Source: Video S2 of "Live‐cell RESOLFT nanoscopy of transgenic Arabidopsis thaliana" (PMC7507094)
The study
The authors test RESOLFT, a super-resolution method that uses reversibly switchable fluorescent proteins and comparatively low light doses, on living green plant tissue. They use transgenic Arabidopsis expressing rsEGFP2 fused to the microtubule-associated protein MAP4 (UBQ10 promoter), which labels microtubules.

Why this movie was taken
It is the extended time-lapse test. A leaf disc from an approximately 21-day-old plant was mounted in PBS under a coverslip without further treatment, and cortical microtubules in a leaf epidermis cell were imaged continuously. There is a single panel and one channel (detected at 500–550 nm), shown in a black-red-yellow colour map in which brighter means more rsEGFP2-MAP4 signal. There are 250 RESOLFT frames, each taking about 12 s, so about 50 min in total. The paper gives an area of 47 µm² and a pixel size of 30 nm; these do not agree exactly with the file's pixel dimensions, so the scale is uncertain. No clock or scale bar is visible in the frames shown.

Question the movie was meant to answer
Over a long continuous recording, what happens to the arrangement of the labelled filaments and to their fluorescence signal?

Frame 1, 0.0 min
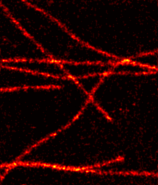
The filaments are cortical microtubules, hollow tubulin polymers held just beneath the plasma membrane of a leaf epidermal cell. In plant cells generally, they lack a central organizer: new ones usually start on existing microtubules, plus ends alternate between growth and shrinkage, minus ends can slowly lose subunits, and katanin severs many at branches and crossovers. Shallow encounters often produce bundles, while steep ones end in crossover or collapse. The resulting array guides cellulose synthase and so influences wall-building. rsEGFP2-MAP4 binds along the polymer, so its signal reports microtubules with bound label rather than free tubulin, and MAP4 may itself stabilize or bundle them. The recording tests whether the array keeps remodelling, and the label keeps fluorescing, through some 50 minutes of repeated switching.

At the start, the array is sparse and mixed in orientation, with several near-parallel microtubules crossed by oblique ones. Signal is higher at crossovers and along the lowest tract, as expected where polymers overlap; that tract divides into two arms, suggesting a bundle separating or a branch. Three microtubules end within view, one of them on that tract, and these are candidate sites for growth or shrinkage. One frame cannot show their polarity or direction of change. The beaded signal probably reflects limited photon counts as well as uneven MAP4 binding.

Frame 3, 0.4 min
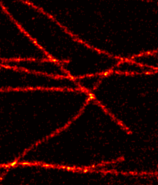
The array is already remodelling by end dynamics: two microtubules grow while a third rapidly shortens. The short free-ended microtubule reaches the neighbouring oblique one within about 12 s. It then appears to merge with it at roughly 40–45°, where the thicker signal toward the next crossover suggests bundling, though simple overlap is possible. The oblique microtubule's own free end advances in both steps. Both are probably plus ends adding GTP-tubulin.

The uppermost of the near-parallel microtubules, still continuous at 0.2 min, now stops just past its first crossover. The tract it joined beyond the missing stretch is also dimmer, so it probably ran on there and depolymerized back through it. About 3.5 µm is lost in one step, roughly 17 µm/min or faster on the stated area. Catastrophe at its plus end, or severing followed by shrinkage, would fit; plus ends in Arabidopsis cotyledon epidermis shrink at about 19 µm/min (PMC5443160).

The rising filament has weakened just above the central crossover, possibly an early break. The free arm of the lowest tract has not moved, suggesting a paused or stabilized end.

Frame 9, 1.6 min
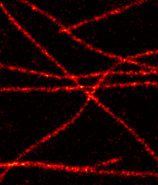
Growth now dominates in this patch, with three free ends advancing while one microtubule is lost. The microtubule that was shortening is gone from view within the next 12 s, so its depolymerization was not rescued here. The oblique end extends until it leaves the field at about 1.0 min. The end that reached the central junction emerges beyond it by 0.8 min and advances steadily to the field edge. This corrects two earlier readings: that encounter was a crossover, not bundling, and the rising filament's weak stretch recovered by 0.6 min, so it was not a break.

A newcomer elongates inward from the opposite side and has just crossed the upper oblique microtubule. Using the stated area, these ends advance roughly 2–3 µm/min, within the known plus-end range. If they are plus ends, the array has mixed polarity, and its new crossovers are potential katanin sites. The lower tract's arm remains essentially stationary, consistent with pause.

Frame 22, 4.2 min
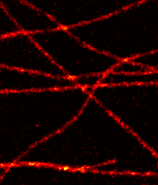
The newcomer completes its growth across the patch, and the array then settles. Its end reaches the steeper oblique microtubule by 2.0 min, crosses it by 2.4 min and leaves the field by 2.8 min. It holds about 2.5–3 µm/min on the stated area, with no pause resolvable at this sampling. The encounter is steep, about 65°, where crossover rather than bundling is expected.

As the tip passes, the new segment shifts sideways by roughly 0.25 µm and then stays put. It was probably not yet firmly held at the membrane; in other plant cells, CLASP helps anchor microtubules there.

No microtubule is severed or lost between 1.6 and 4.2 min, so the new crossovers persist without visible katanin cutting. The lower tract's free arm has shortened by about 0.3 µm since the start, slow enough for minus-end loss, though end flicker makes this tentative. rsEGFP2-MAP4 signal shows no clear overall fading; its changing bright spots do not persist.

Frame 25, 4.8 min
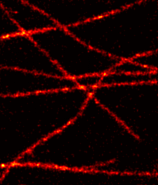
The patch leaves its settled phase as one long microtubule switches to shrinkage. The descending microtubule that grew through the central junction and out of view still reached the field edge at 4.6 min. By 4.8 min its free end lies about 1 µm inside, so it shortened at 5 µm/min or faster on the stated area, about twice its growth rate. That fits catastrophe at a plus end that has lost its GTP-tubulin cap. A small gap also opens just below its crossover with the rising filament. Katanin could have cut there, but one frame cannot separate that from uneven label.

Along the former newcomer, the stronger rsEGFP2-MAP4 signal spreads inward past its first crossover at about 2 µm/min. A second microtubule is probably growing alongside it, in the opposite direction, forming a bundle. The lower near-horizontal microtubule shifted sideways by about 0.15 µm at one end and stayed there, suggesting loose membrane attachment. The lower tract's free arm has not moved, so its slow shortening remains unconfirmed.

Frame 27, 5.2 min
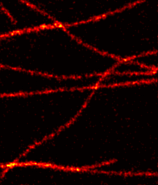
The descending microtubule undergoes rapid, unrescued depolymerization. Its free end recedes about 3.7 µm by 5.0 min, to the upper near-horizontal microtubule, then about 3 µm more by 5.2 min, leaving a short stub beyond the upper oblique one. On the stated area that is roughly 15–18 µm/min, fast but plausible for plant plus ends and several times its earlier growth rate. This asymmetry supports plus-end catastrophe: without a GTP-tubulin cap, protofilaments peel apart faster than tubulin can add.

Similar retreat in both steps makes one continuously shrinking end sufficient, so the earlier gap needs no katanin cut, though a brief cut cannot be excluded. The end passes four crossovers without rescue, so neither the crossings nor bound MAP4 stopped it here. The crossed microtubules persist, showing selective turnover, and the shared label at the lost junctions disappears with the polymer.

Stronger signal on the former newcomer now reaches its crossover with the steeper oblique microtubule, consistent with the proposed bundling partner still extending. The lower tract's free arm remains paused.

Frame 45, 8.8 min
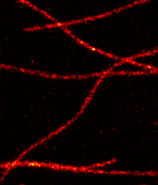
Catastrophic disassembly continues to thin the array, and at least two more tracts lose polymer. The stub of the descending microtubule is gone by 5.4 min, extending its unrescued shrinkage. The lower near-horizontal microtubule still spans the patch at 5.8 min. By 6.0 min only a 1.4 µm stub remains, on the side it originally grew from, and by 6.2 min that is gone too. Shrinkage therefore runs back along its growth path, as expected for plus-end catastrophe. At least 4.9 µm is lost in one step, about 24 µm/min or faster on the stated area, so more than one retreating end, for example after a cut, cannot be excluded.

The uppermost tract first strengthens past its crossover until rsEGFP2-MAP4 signal is high along its whole visible length, as the proposed bundle partner grows across. From 8.2 min the strong stretch withdraws the way it came, losing about 3.8 µm by 8.4 min (near 19 µm/min), until single-filament signal remains at 8.6 min. The remaining microtubule then shows a free end about 1 µm inside the field at 8.8 min, at the opposite end. Opposite retreat directions support an antiparallel bundle, and neighbours keep their signal, so bleaching is an unlikely cause. Bundling and bound MAP4 gave no lasting protection here. The lower tract's free arm remains paused.

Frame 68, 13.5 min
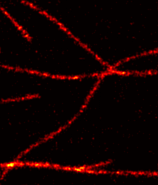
The array turns over from disassembly to growth, and one microtubule does both within about three minutes. The uppermost tract is gone by 9.2 min, continuing its shrinkage. The oblique microtubule crossing the rising filament shows stronger signal near the field edge from 9.4 to 10.6 min, probably from a second polymer that grew in briefly and was lost by 10.8 min. The oblique one itself then shortens: its end recedes about 1.7 µm per 12 s step through 11.2 min, near 9 µm/min on the stated area and slower than the earlier catastrophes. It stops at about 11.4 min as a stub of roughly 1.5 µm and elongates again from the same point at about 2 µm/min. This is the first rescue here; the stub has single-filament signal, so no hidden second end is needed. Regrowth takes a straighter course and by 13.5 min reaches the upper near-horizontal microtubule at about 40°. Stronger signal just beyond suggests bundling, but crossover remains possible.

Two other microtubules enter from the same side after 12.7 min, growing at about 2 µm/min or faster, probably at plus ends. Their clear rsEGFP2-MAP4 signal shows that functional label still binds polymer new to this patch. The lower tract's free arm remains paused within end flicker.

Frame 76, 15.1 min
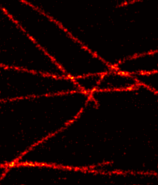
The array keeps rebuilding through sustained plus-end-like growth: three ends cross the patch at roughly 2–3 µm/min on the stated area, and none pauses or undergoes catastrophe in view. The regrowing oblique microtubule emerges beyond the upper near-horizontal one by 14.1 min and leaves the field by 14.9 min, so that encounter was a crossover, not lasting bundling.

Of the two recent entrants, the steeper one crosses the same near-horizontal microtubule by 14.5 min and the rising filament by 15.1 min. The shallower one crosses the rising filament by 14.5 min and reaches the regrown oblique microtubule at 15.1 min. Its tip bends toward that neighbour, but merging and crossing cannot yet be separated. A fourth end enters from the opposite side after 14.3 min, again suggesting mixed polarity.

These crossings create new potential katanin sites. At 15.1 min the rising filament shows a weak stretch just below them, possibly a cut but equally uneven label. The lower tract's free arm remains paused.

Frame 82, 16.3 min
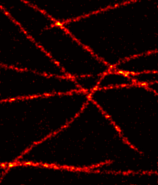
Plus-end-like growth continues to fill the array, with no catastrophe in view and every encounter ending in crossover. The shallower entrant merges with the regrown oblique microtubule at 15.3–15.5 min, then emerges beyond it and reaches the field edge by 15.7 min. Its bent tip therefore did not lead to lasting bundling, despite an angle of roughly 35–40°, at which plant microtubules often bundle.

The steeper entrant grows about 2.6 µm through open cortex, advancing in every frame at about 2 µm/min on the stated area, and now heads toward the lower tract. The end from the opposite side starts more slowly, then averages about 2.5 µm/min. It meets the regrown oblique microtubule at 16.1 min and appears as a faint tip beyond it at 16.3 min, so these opposed ends keep building a mixed-polarity network if both are plus ends.

The rising filament's weak stretch was not a cut, as it is continuous again by 15.3 min. The upper near-horizontal microtubule now has a similar gap, which could equally be uneven rsEGFP2-MAP4 signal. The lower arm remains paused.

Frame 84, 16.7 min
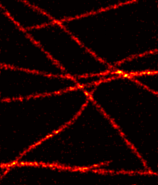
The array now reorganizes by sideways movement as well as by growth. The shallower entrant, which had crossed the open cortex separately, swings toward the upper near-horizontal microtubule. Its far portion has closed part of the gap by 16.5 min and merges by 16.7 min, a shift of about 0.4 µm on the stated area. Higher rsEGFP2-MAP4 signal on the shared stretch fits two polymers side by side. This is probably zippering of weakly anchored microtubules, by crosslinkers such as MAP65 or perhaps the MAP4 label itself; passive displacement into overlap is possible. Bundling can thus follow an initial crossover.

The rising filament becomes faint between the two merging microtubules, from displacement, uneven label or a cut. The upper near-horizontal gap closed by 16.5 min, so it was not a lasting cut.

The steeper entrant straightens, grows at about 2 µm/min and touches the lower tract's longer arm steeply; the opposed end reaches that entrant's older portion. Neither yet emerges beyond. The lower free arm stays paused.

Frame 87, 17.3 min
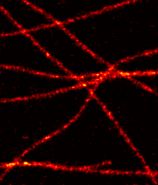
Plus-end-like growth carries both recent arrivals through their crossovers and out of view, so neither encounter with an older microtubule caused lasting pause, bundling or catastrophe. The opposed end, last seen touching the steeper entrant's older portion, emerges beyond it by 16.9 min and reaches the field edge by 17.1 min, at roughly 3 µm/min on the stated area. The steeper entrant emerges past the lower tract's longer arm over the same frames. That contact was steep, where crossover is the usual outcome in plant arrays.

The rising filament's faint stretch between the merging microtubules is restored by 16.9 min, so it was not a lasting cut. By 17.3 min the shallower entrant, upper near-horizontal microtubule and rising filament lie closer together around the shared stretch. This fits zippering spreading inward by crosslinking, but the change is small, and crowding at a three-way crossing could look similar.

No microtubule shrinks visibly, and the lower free arm remains paused.

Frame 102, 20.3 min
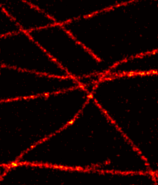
The array holds a settled state for nearly three minutes, then returns to catastrophic disassembly as the regrown oblique microtubule shortens again. It is complete to the field edge at 20.1 min, but by 20.3 min it ends about 0.5 µm short of its crossover with the rising filament. At least 2.7 µm is lost in this single step, about 14 µm/min or faster on the stated area, and shrinkage may still be under way. Plus-end catastrophe fits, because this end faces the direction of its earlier growth. Katanin cutting at the crossover would also need the far fragment to vanish.

The crossed filaments stay intact, and rsEGFP2-MAP4 elsewhere keeps its signal, so polymer loss explains the gap better than bleaching.

The shallower entrant and upper near-horizontal microtubule remain joined on their shared stretch, supporting stable bundling. Closer in, their strands and the rising filament stay resolvable, so the suggested inward zippering has not progressed. The lower arm remains paused.

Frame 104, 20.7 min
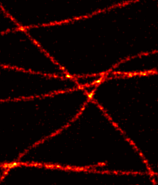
The regrown oblique microtubule completes an unrescued catastrophe. Its free end recedes about 3 µm by 20.5 min, passing its crossover with the microtubule that grew in from the opposite side, and no polymer remains in view by 20.7 min. On the stated area that is roughly 15 µm/min, matching the earlier descending microtubule, faster than this polymer's earlier rescued shrinkage of about 9 µm/min, and several times its own growth rate of about 2 µm/min. This fits protofilaments peeling from a plus end without its GTP-tubulin cap.

The rescue therefore bought about nine minutes of polymer rather than lasting stability, and neither the crossover nor bound MAP4 stopped this shrinkage. The crossed microtubule stays continuous and keeps its rsEGFP2-MAP4 signal, again showing selective polymer loss rather than bleaching. The bundle persists, and the lower arm remains paused within end flicker.

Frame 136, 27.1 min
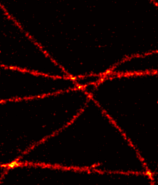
The patch stays nearly settled until 25.9 min, then loses the microtubule that had grown across from the opposite side. It still reaches the field edge at 25.9 min. By 26.1 min its free end has retreated about 2.5 µm, back past its crossover with the steeper entrant, and by 26.3 min the remaining 3 µm is gone. It shortens back along its earlier growth path at roughly 12–16 µm/min or faster on the stated area, as expected for unrescued plus-end catastrophe. The steeper entrant stays intact, so bleaching is again an unlikely cause.

Another microtubule appears at the opposite upper corner by 24.5 min and persists, though too little is visible to judge its direction. The upper near-horizontal microtubule looks brighter at 27.1 min, but only in that frame, so this is signal flicker rather than a second polymer. The rising filament is faint around its crossover with the steeper entrant, but similar gaps have closed before, so katanin cutting is unproven. The bundle persists. The lower arm's end recedes by about 0.2 µm, mostly before 22.5 min, which is compatible with slow minus-end loss.

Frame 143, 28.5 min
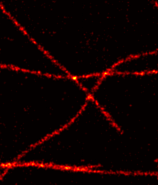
Catastrophic disassembly resumes and takes two microtubules within about 25 s, ending the bundle. Through 28.1 min the array holds. By 28.3 min the shared stretch has dropped to single-filament rsEGFP2-MAP4 signal, and the partner that ran nearer the lower tract before joining now stops at the steeper entrant. By 28.5 min none of it remains in view. Each step removes about 3 µm, roughly 15 µm/min or faster on the stated area, matching earlier unrescued catastrophes. The other partner stays continuous, so the bundle read earlier as stable lasted about 11 minutes, and bundling did not protect one member from depolymerizing.

The steeper entrant, complete at 28.3 min, loses about 2.4 µm by 28.5 min, back through the lower tract's longer arm. Its retreating end faces its earlier growth direction, fitting plus-end catastrophe, and shrinkage may be continuing. The near-coincidence could be chance.

The rising filament is continuous again by 27.3 min, so its faintness was not a lasting cut. The lower arm remains paused.

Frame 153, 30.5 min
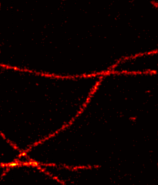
Disassembly and growth now run side by side: two microtubules depolymerize while a new one crosses the same corner. The steeper entrant continues its unrescued catastrophe, losing about 6 µm by 28.9 min (roughly 16 µm/min on the stated area) and disappearing by 29.1 min.

A newcomer enters near the lower tract by 29.3 min, reaches the rising filament by 29.5 min, crosses it and the tract, and leaves the field by 30.5 min. Its pace of roughly 2 µm/min fits plus-end growth.

The tract's longer arm reaches the field edge at 29.9 min, ends about 1 µm inside at 30.1 min, and has withdrawn to about the paused arm's end by 30.3 min, probably by catastrophe. Shrinkage was already under way as the newcomer met the tract, so the crossing need not have caused it. By 30.5 min the doubled rsEGFP2-MAP4 signal has drawn back about 2 µm more (near 10 µm/min), leaving single-filament signal along most of the tract, yet the paused arm persists with its end unmoved. The tract was therefore a bundle of separate microtubules, with one partner stable while its neighbour depolymerized. Only the stretch nearest the field edge is still doubled, so the shrinking partner probably ends there for now.

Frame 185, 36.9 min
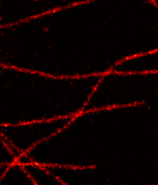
The array swings back to growth: at least three microtubules enter and no free microtubule is seen shrinking. After about two settled minutes, one enters by 32.9 min from the side opposite most recent arrivals, grows at about 2 µm/min on the stated area and spans the upper corner by 34.7 min. A second enters from the other side by 34.3 min and grows at about 2.3, then 1.9 µm/min, plausible for plus ends. It meets the rising filament at roughly 35–40° and emerges beyond, another shallow crossover without lasting bundling. Its older part shifts sideways by about 0.4 µm as the tip advances, suggesting weak membrane anchoring.

A third cuts the extreme corner at 35.1 min and by 35.3 min lies about 2.4 µm long, nearly parallel to the earlier newcomer. That is too fast for growth, so an existing polymer probably swung or slid in from outside the field, again pointing to loose anchoring.

The lower tract has single-filament rsEGFP2-MAP4 signal from 30.7 min, so its shrinking partner is gone. Only the stretch by the field edge doubles again, from 32.7 to 33.9 min, probably a polymer that grew in briefly. The paused arm ends perhaps 0.15 µm farther back, too little to confirm slow minus-end loss.

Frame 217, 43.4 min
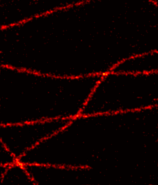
The array finishes its growth phase, loses one microtubule, then stays settled for five minutes. The microtubule that had crossed the rising filament extends to the field edge by 37.1 min and remains there, so its shallow crossover is stable.

Of the two near-parallel microtubules beside the lower tract, the one farther along the paused arm, which grew in at about 29–30 min, still spans the corner at 38.2 min and is gone by 38.4 min. At least 3.4 µm disappears in one step, about 17 µm/min or faster on the stated area, matching the catastrophes seen elsewhere. Sideways merging is less likely, because its neighbour gains no lasting rsEGFP2-MAP4 signal. No retreating end was caught, so polarity is not shown by this loss.

The paused arm's end has drifted back about 0.15 µm since 36.9 min. This adds to earlier small retreats and favours slow minus-end loss, though each step is within flicker. The surviving microtubules stay continuous and readily traceable, so functional label persists, although two long-lived ones are now roughly 10–20% dimmer than in the first minutes.

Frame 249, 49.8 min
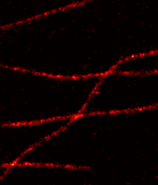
The array runs one more cycle of growth and loss, ending sparse but still dynamic. A microtubule enters by 43.8–44.0 min and grows at about 2 µm/min on the stated area, plausible for a plus end. It meets the rising filament at a shallow angle, runs alongside it for up to about 1 µm, then emerges by 45.6 min. By 47.2 min its far portion joins the lower near-horizontal microtubule, where doubled rsEGFP2-MAP4 signal suggests bundling by crosslinkers or the label itself.

The bundle is brief. Still complete at 47.8 min, the newcomer has retreated about 2.8 µm by 48.0 min, to just beyond the rising filament, and is gone by 48.2 min: roughly 14 µm/min or faster, back along its growth path, so unrescued plus-end catastrophe fits. The microtubule crossing the lower tract since about 35 min vanishes between 47.6 and 47.8 min, too fast to show its end. The short stretch visible at the upper corner since about 24.5 min is also lost, by 48.4 min. Three losses within a minute could be chance. Neighbours remain continuous, so bleaching cannot explain them.

The paused arm recedes perhaps another 0.1 µm, still compatible with slow minus-end loss. After some 50 minutes, surviving polymers carry clear though weaker signal, so functional label persists.

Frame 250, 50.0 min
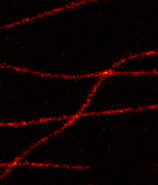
The array does not visibly change in this last 12 s step. All five microtubules in view stay continuous, their crossovers hold, and the paused arm of the lower tract ends where it did before, so no growth, shrinkage or severing is resolved. A tiny spur beside the rising filament at 49.8 min is gone by 50.0 min. It could have been a short-lived nascent branch, but it is no larger than the speckle nearby. The brighter rsEGFP2-MAP4 signal at the upper crossover is also within flicker.

This calm resembles the earlier settled phases and does not show that dynamics have stopped, since three microtubules were lost only about two minutes earlier. Over the recording, individual polymers turned over repeatedly while a few persisted. Single stretches of two long-lived microtubules are now about 25–30% dimmer than in the first minutes, so fading is modest and the polymers stay traceable. That probably reflects rsEGFP2's tolerance of repeated switching, perhaps helped by exchange of bound MAP4 with unbleached label from elsewhere in the cell.

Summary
Cortical microtubules beneath the plasma membrane of this leaf epidermal cell remodel one polymer at a time, and rsEGFP2-MAP4 reports where polymer exists. Ends that are probably plus ends grew at about 2–3 µm/min on the stated area, then usually shrank at roughly 14–19 µm/min where resolved; with 30 nm pixels all lengths and rates would be a quarter lower. Growth dominated from 0.2 to 2.8 min, 11.4 to 17 min and 33 to 37 min. Losses clustered at 4.8–11.4, 20.3–30.7 and 47.6–48.4 min, with single losses at 0.4 and 38.4 min and settled intervals between. Most encounters became crossovers. Bundles formed, but members still depolymerized, and only one rescue was seen, about 11.4 min, after slower shrinkage of 9 µm/min. The rising filament, the upper near-horizontal microtubule and the lower tract's free-ended one persisted throughout.

That free arm looks paused in short steps, but its end recedes progressively by about 1.4 µm over 50 min. This favours slow minus-end loss, although its polarity is unmarked.

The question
The movie answers the arrangement part clearly. A mixed-orientation array keeps turning over: polymers grow in (0.2–2.8, 12.7–17.3 min), bundle (16.7–28.1, 47.2–47.8 min) and vanish (4.8–5.4, 20.3–20.7, 28.3–29.1 min), while three persist from 0.0 to 50.0 min.

It also answers most of the signal part. Surviving microtubules remain readily traceable at 50.0 min, and new polymers are labelled late (44 min), so usable fluorescence lasts through 250 frames. Total signal falls and recovers with polymer number, but single stretches of two persistent microtubules end about 25–30% dimmer than in the first minutes. Bleaching is the likely cause, although focus drift or less bound label could contribute. Remodelling shows the array stayed active, but without an unilluminated control it cannot exclude light effects.

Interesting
The lower arm's end recedes at only about 0.03 µm/min, far below the 1.4 µm/min minus-end shrinkage measured in Arabidopsis cotyledon epidermis (PMC5443160). Its minus end may be protected, perhaps by SPIRAL2, which binds and stabilizes minus ends (PMC10756542). I am confident of the retreat, but the mechanism is a guess. Imaging an EB1 plus-end marker and SPIRAL2 together, and repeating this in *spiral2* mutants, would test it.

Shrinkage here is close to the 19 µm/min plus-end rate in that study, but growth is well below its 7 µm/min. MAP4 label, leaf age, temperature or the uncertain scale could each contribute; tubulin-labelled cells imaged the same way would separate them.

Many crossovers formed, yet no lasting cut was resolved; every followed gap closed or could be explained by end shrinkage. MAP4 label might impede katanin, or this patch may simply have low severing activity. Confidence is low from one small area. Severing per crossover could be compared between MAP4 and tubulin labels, with katanin imaged alongside.

Three microtubules lasted 50 min while neighbours they crossed vanished within seconds once shrinkage began. Their persistence is clear, but its cause is not. They may be better anchored, or repeatedly rescued out of view. Wider imaging, CLASP localization and bleach marks on the lattice would distinguish these.

